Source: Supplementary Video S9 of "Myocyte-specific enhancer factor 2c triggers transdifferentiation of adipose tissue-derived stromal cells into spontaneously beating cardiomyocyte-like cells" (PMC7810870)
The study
The authors take the stromal vascular fraction (SVF, a mixed cell population) from inguinal subcutaneous fat of adult C57BL/6J mice, grow it as a primary culture on uncoated plastic in minimal growth medium without added inducing factors, and examine the identity and physiology of the contracting cells found in these cultures.

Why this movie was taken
It is part of the functional description of a cluster of contracting SVF cells on day 28 of culture. Cells are loaded with Fluo-8 AM, a calcium dye (green, brighter when intracellular calcium rises). Single panel, widefield fluorescence, recorded in video mode at 15 frames/s according to the methods; many frames in this file are repeats. No drug is mentioned for this movie. No clock or scale bar is visible in the two frames checked.

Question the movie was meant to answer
How does the calcium signal behave over time in individual cells of the cluster, and how do the cells compare with one another?

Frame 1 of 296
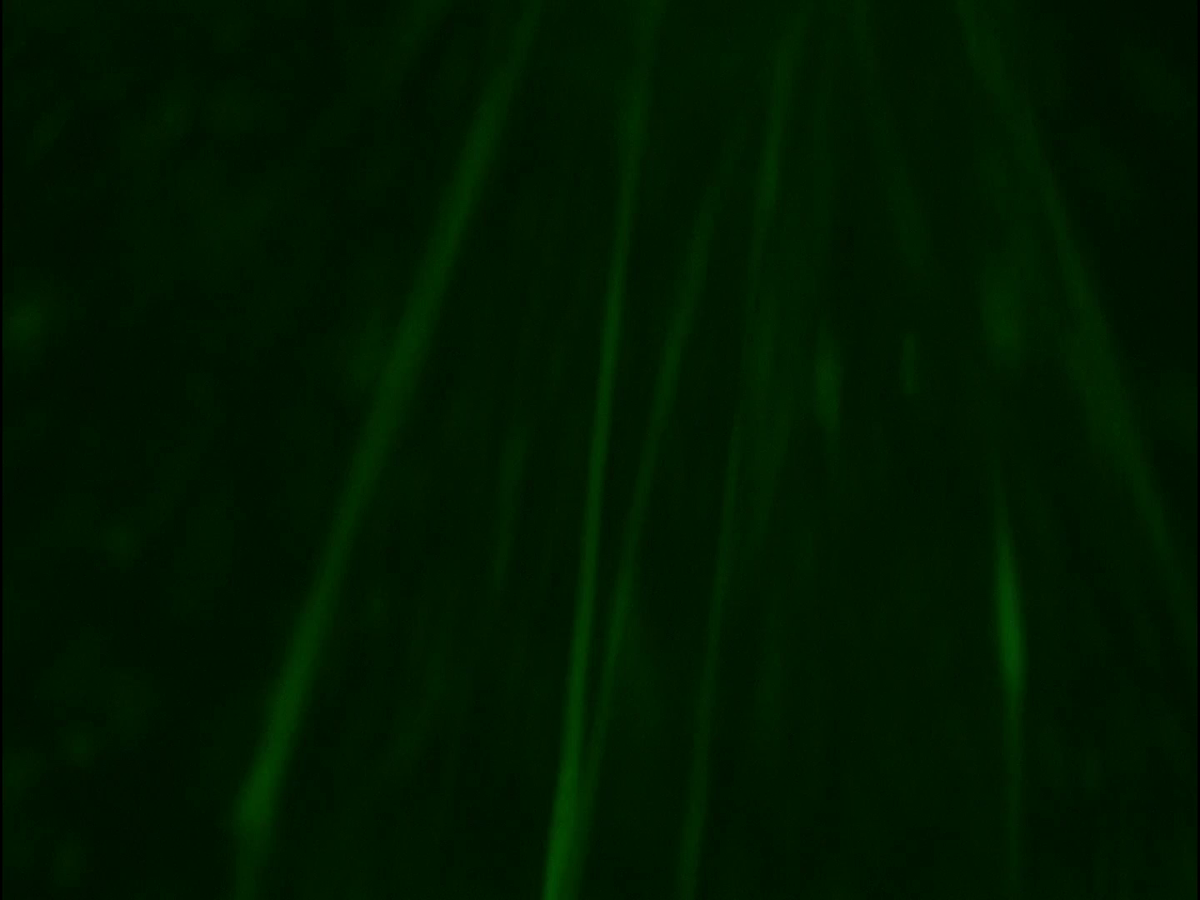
These are long, thin cells that grew out of the stromal vascular fraction of mouse subcutaneous fat and, by day 28, have formed a contracting cluster. They run as narrow, mostly unbranched fibres that fan out from a shared region, a form that resembles skeletal myotubes more than a compact cardiac-like sheet. Shape does not settle identity: in other mouse cultures of this kind, thick multinucleated tubes beat partly in synchrony and stop when external calcium is removed, a cardiac-like trait (PMC4206990). In striated muscle generally, depolarisation opens calcium release from the sarcoplasmic reticulum, calcium binds troponin so that myosin can pull on actin, and SERCA refills the store. Fluo-8 reports the cytosolic part of that cycle, so the movie can test whether fibres fire separately or rise together.

The cluster is probably in a twitch rather than at rest. A small rounded body and a small spindle-shaped cell are drawn out along the fibre axis, as if moving during the exposure, while the left outer fibre, the brightest central fibre and a short lower-right fibre stand clearly above the faint surrounding cells, which may be non-contractile stroma. Thickness or dye loading could add to that contrast, and a single frame cannot show rhythm or coupling.

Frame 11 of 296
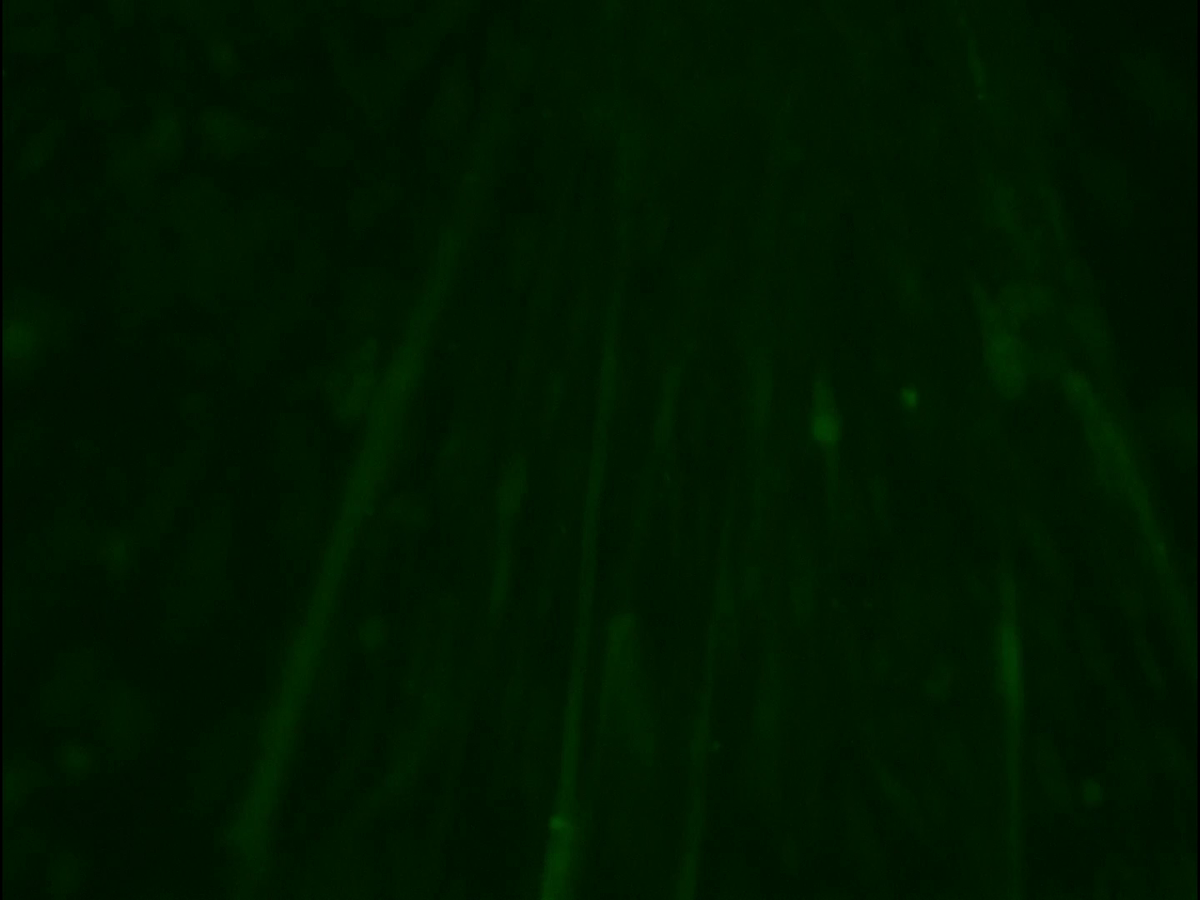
The long fibres are clearing calcium from their cytosol and have probably just relaxed from a twitch. Small bodies among the fibres were smeared along the fibre axis at first, and by the next distinct image they had become compact and then almost stayed put. The cluster was therefore probably moving during that first exposure, though a focus change could add to the blur. Fluo-8 drops early in several fibres and fades further while their positions hold, so calcium keeps falling after most of the visible motion ends. SERCA refilling the sarcoplasmic reticulum would explain this, with some export by the sodium-calcium exchanger.

The small rounded body and the surrounding faint cells do not fade in the same way, which argues against bleaching or lamp drift. Several fibres, including the left outer, central and short lower-right ones, decline over the same interval. That hints at a shared event, but one decay cannot establish coupling.

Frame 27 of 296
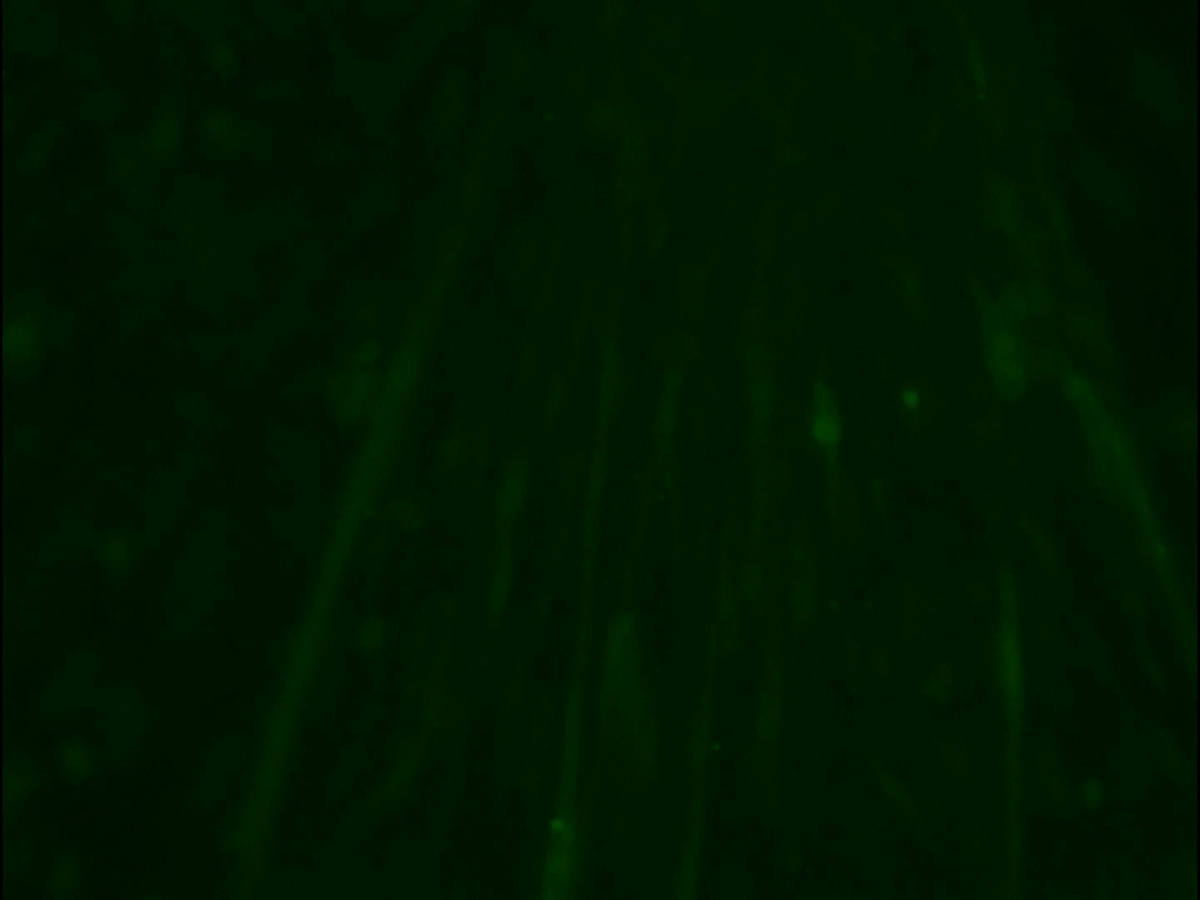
The fibres are still lowering their cytosolic calcium, but only slowly now, as expected in the late tail of a transient when SERCA and sodium-calcium exchange bring calcium toward its resting level. Fluo-8 fades gradually along the left outer fibre and the thin central fibres, with no rebound and no bright front travelling along any of them. The fibres also hold their positions, so the cluster appears mechanically relaxed while the last calcium is cleared. Slow release of calcium from the dye itself could lengthen this tail.

The decline is uneven. The short spindle-shaped cell and the right-hand fibre keep much of their signal, as do the small rounded body and the faint surrounding cells. What remains in them may be baseline dye, cell thickness or higher resting calcium, which raw brightness cannot separate. No fibre fires again in this interval, so rhythm and coupling remain untested: a shared decay does not show that the fibres were triggered together.

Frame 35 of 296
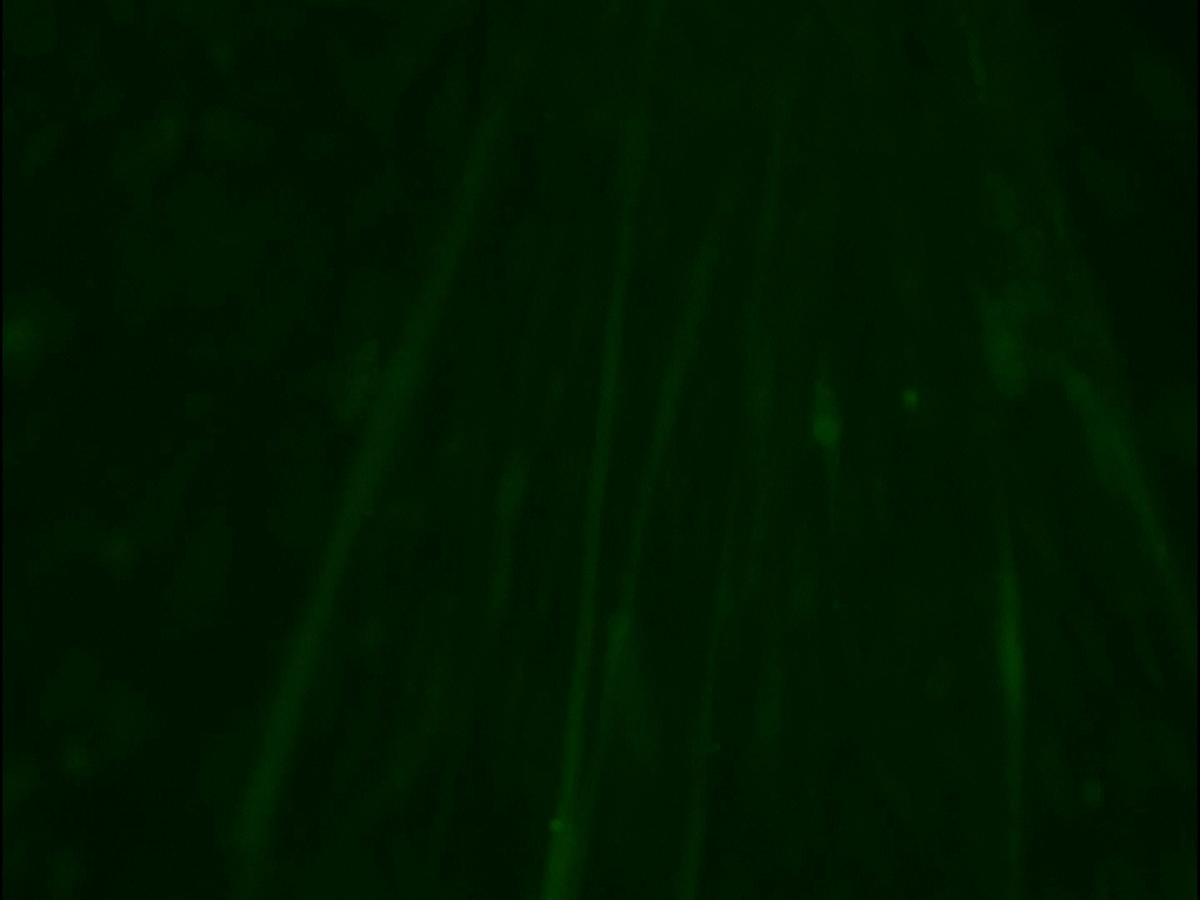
Several fibres begin to fire again: cytosolic calcium turns upward just after the last low point. Fluo-8 brightens modestly along the brightest central fibre, its neighbour and the short lower-right fibre, with the left outer fibre only just reversing its fall, and the neighbouring central fibre, nearly invisible before, now shows along most of its length. The signal is still far below that of the opening image, so this exposure probably ended soon after the onset. It is the only distinct new image here, so the steady level that follows is not a calcium plateau. The rise appears along whole fibres with no front resolved, which fits depolarisation triggering sarcoplasmic reticulum release better than a slow calcium wave.

The small bodies remain at their resting places but lose some sharpness, so the cluster has probably only started to shorten. The small spindle-shaped cell, the right-hand fibre and the faint surrounding cells do not brighten, which argues against a lamp change. The responding fibres may be coupled, or pulled by a common trigger; one joint onset cannot decide, and the image spacing could hide small delays.

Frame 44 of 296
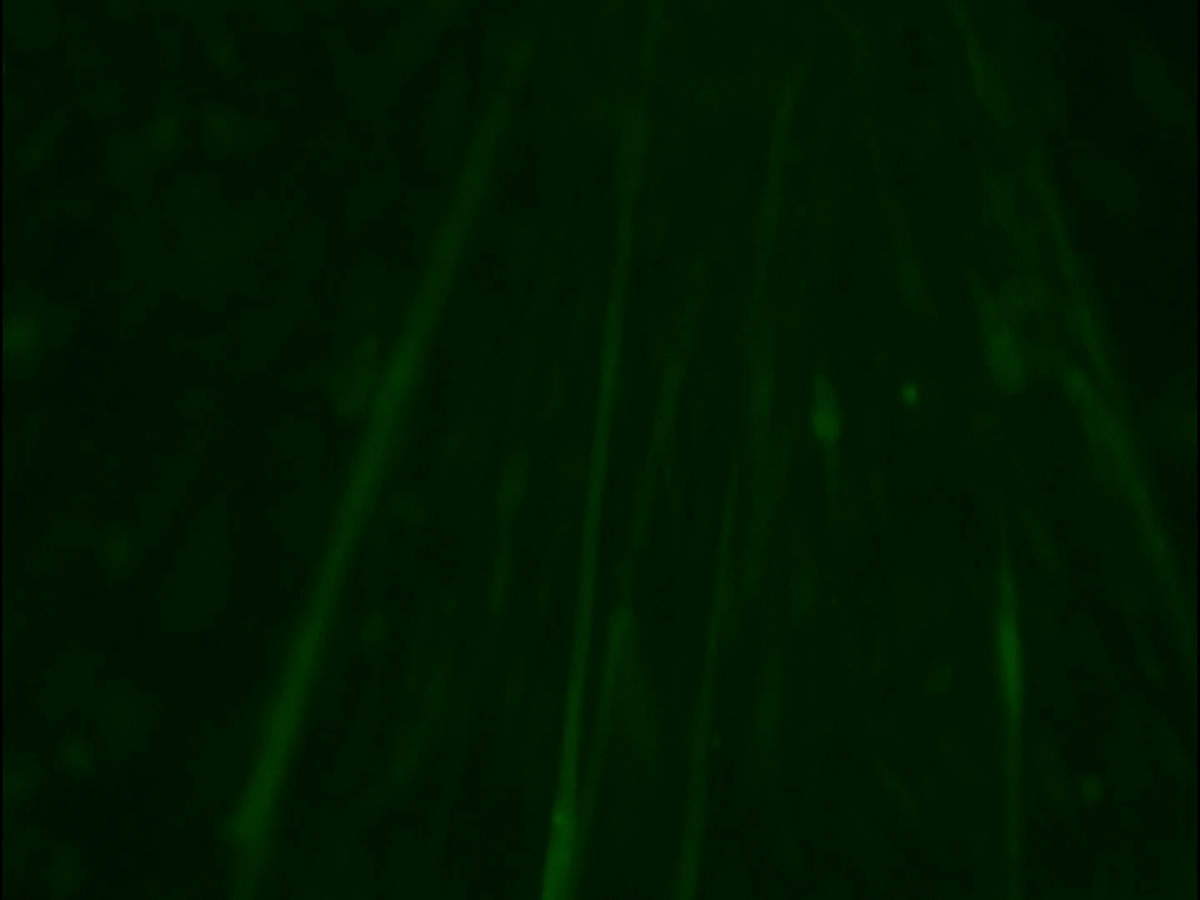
The firing that had just begun now reaches full strength, and the cluster contracts and relaxes. Fluo-8 climbs in the next image step along the left outer, central and lower-right fibres, to about the level of the opening image, and the thin fibres near the convergence region appear. The small rounded body and the spindle-shaped cell shift toward that region and smear along the fibre axis, then become compact almost where they began. The spindle cell does not brighten, so neighbours are probably dragging it.

Calcium outlasts the movement in some cells. With position nearly restored, the left outer fibre keeps about seven tenths of its rise and the brightest central fibre about half, while the neighbouring central fibre has lost about three quarters. Crossbridges may detach once calcium falls below threshold while SERCA keeps pumping. The dye may also lag: in frog muscle, a related high-affinity dye decays far more slowly than free calcium (PMC5030304). Clearance therefore seems to differ between cells.

The early part of the rise and this full rise belong to one firing, because the bodies did not shorten and return between them.

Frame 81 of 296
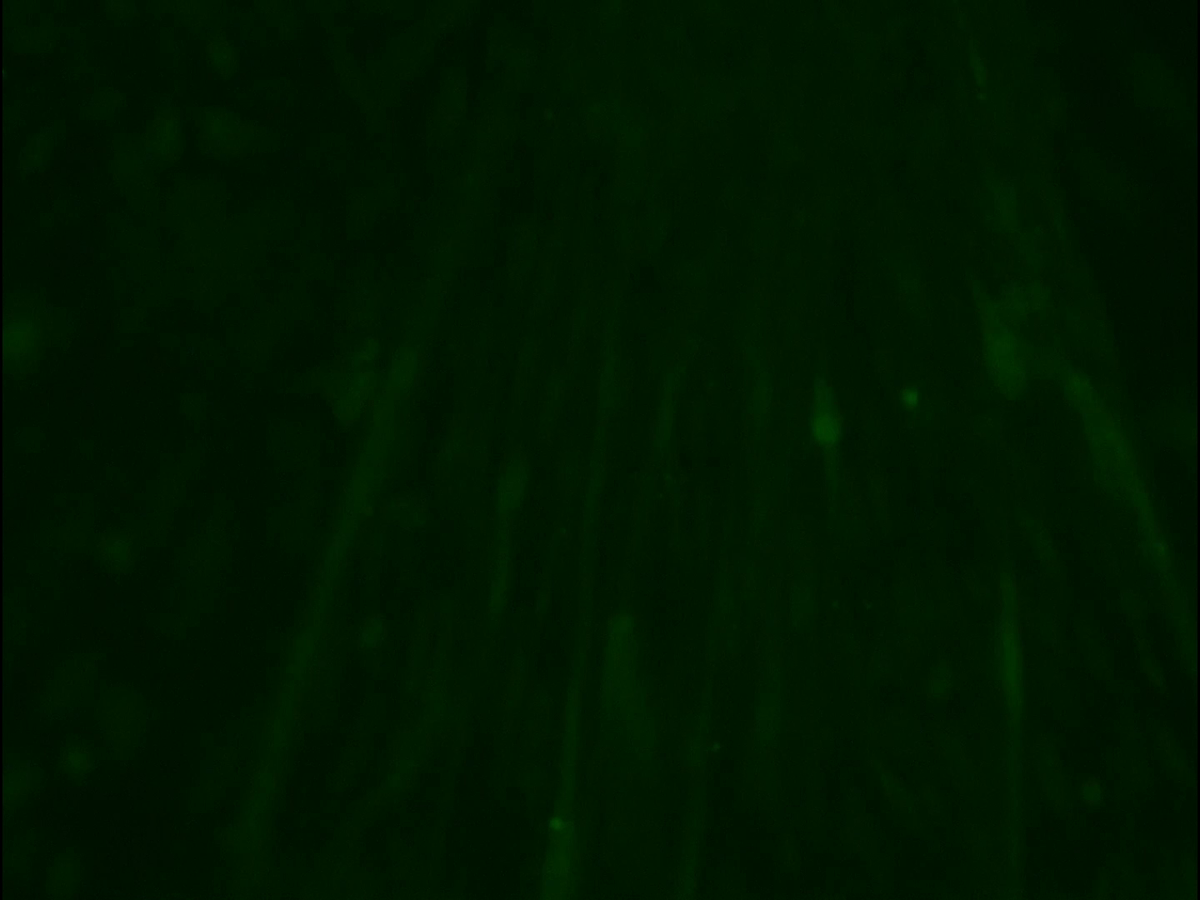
The responding fibres are clearing calcium after the last twitch without firing again. Fluo-8 falls by a roughly constant fraction with each new image, so the decay looks like one smooth process rather than a hold, a fast drop and a separate tail. The left outer fibre loses a little over a third of its remaining signal per step, the lower-right fibre nearly half, and the brightest central fibre rather more than half. Uptake by SERCA, with some extrusion, in proportion to the calcium that remains would produce this, at a different speed in each cell.

The cluster also finishes lengthening: the spindle-shaped cell, the rounded body and a bright spot on the central fibre drift slightly away from the convergence region as calcium falls. Relaxation was therefore not quite over in my last note, though calcium still outlasts most of the movement.

On the right, the thin upper fibre fades almost completely while the thicker cell below keeps its signal. I had treated these as one unresponsive fibre; there are probably two cells, and the upper one shares the event. The stable spindle cell and stromal cells again argue against bleaching. This pause already outlasts the gap between the opening twitch and the next firing, so firing seems irregular.

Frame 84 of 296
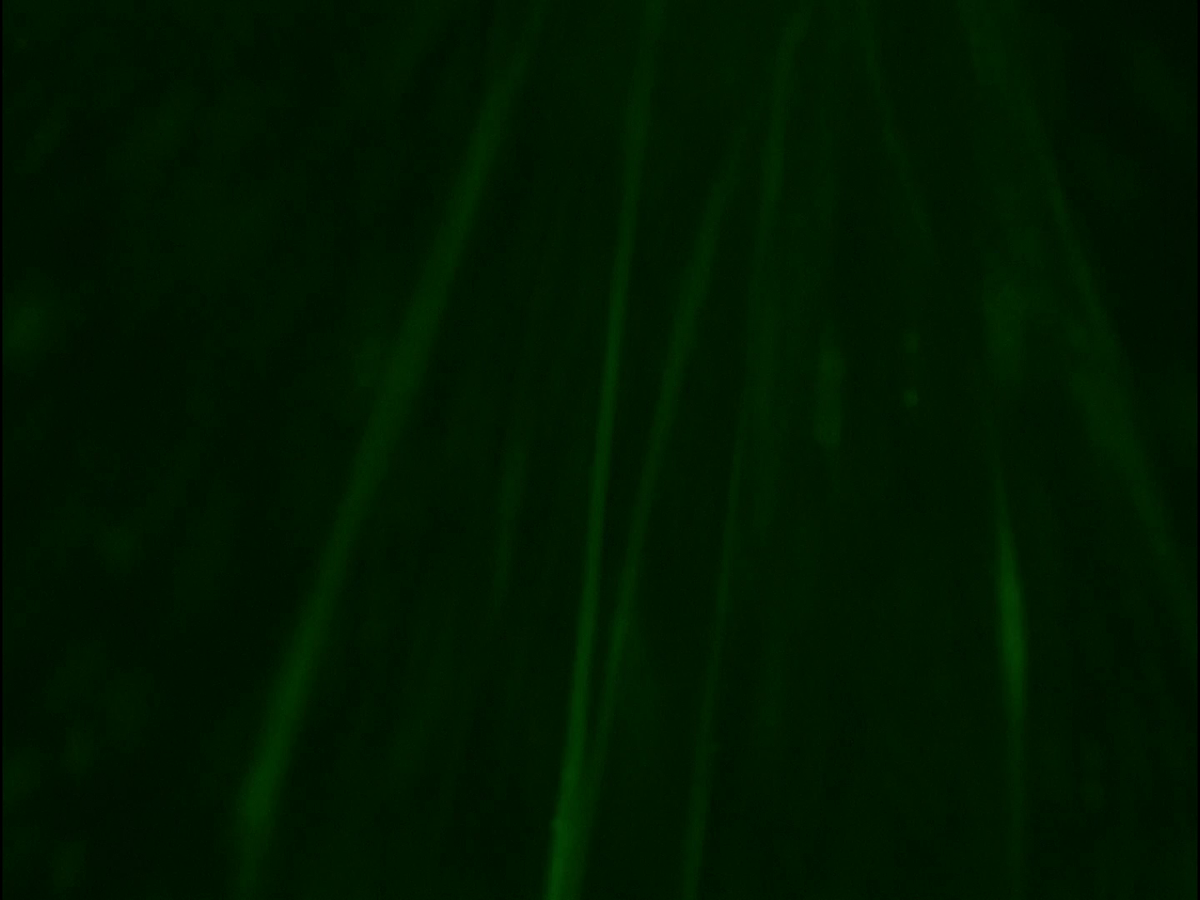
The cluster fires again after its pause, and many fibres raise cytosolic calcium within the same image step. Fluo-8 jumps along nearly the full length of the left outer fibre and the central fibres. Thin fibres near the convergence region, almost invisible at rest, now appear too. The thin upper-right fibre rises with them, which supports treating it as separate from the thick cell below, which does not brighten. No front or delay between fibres is resolved, so membrane depolarisation probably triggers sarcoplasmic reticulum release along each cell.

Shortening begins within this same image. The small rounded body leaves a mark at its resting place and a second one nearer the convergence region, and the spindle-shaped cell smears the same way without brightening. The exposure therefore probably spans the start of the twitch, too coarse to show calcium leading force. Another joint firing after a longer pause makes independent fibre rhythms unlikely, but coupling and a shared trigger, perhaps mechanical, both remain possible.

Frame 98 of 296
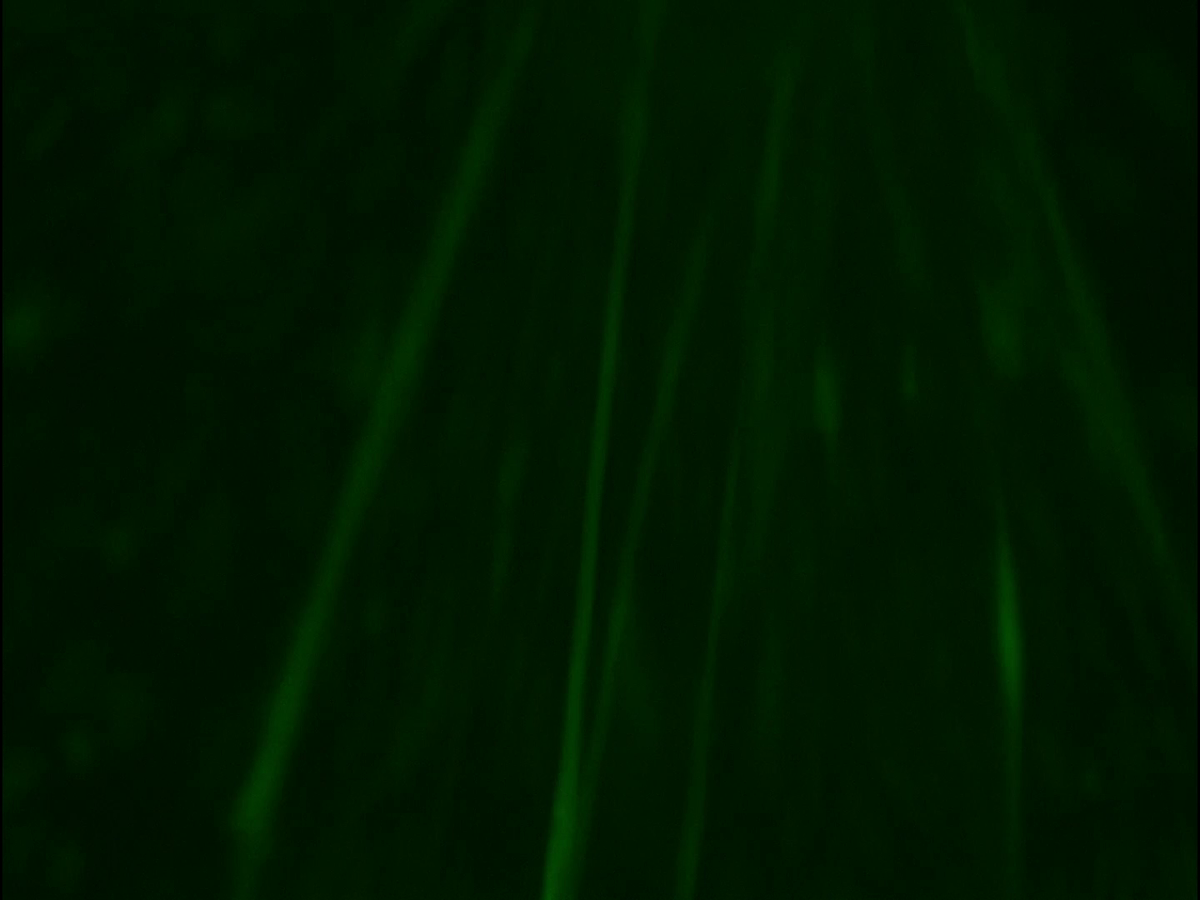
The cluster is probably already lengthening again while calcium stays high in its main fibres. The lower end of the left outer fibre and the bright part of the lower-right fibre move slightly away from the convergence region. The small rounded body, last recorded as two separate marks, now forms one short streak between them, so it is probably still moving back toward rest. The spindle-shaped cell becomes more compact as its neighbours release their pull.

The left outer, brightest central and lower-right fibres gain Fluo-8 signal, most of all the left outer one. The previous exposure probably mixed rest and activity because it spanned the onset, so this image shows the raised calcium more fully. Despite that, the neighbouring central fibre loses signal along its upper part, and the thin fibres near the convergence region fade. Those cells are therefore probably already past their peak, because they clear calcium faster or release it more briefly. Only one distinct new image falls in this interval, and no second firing is seen.

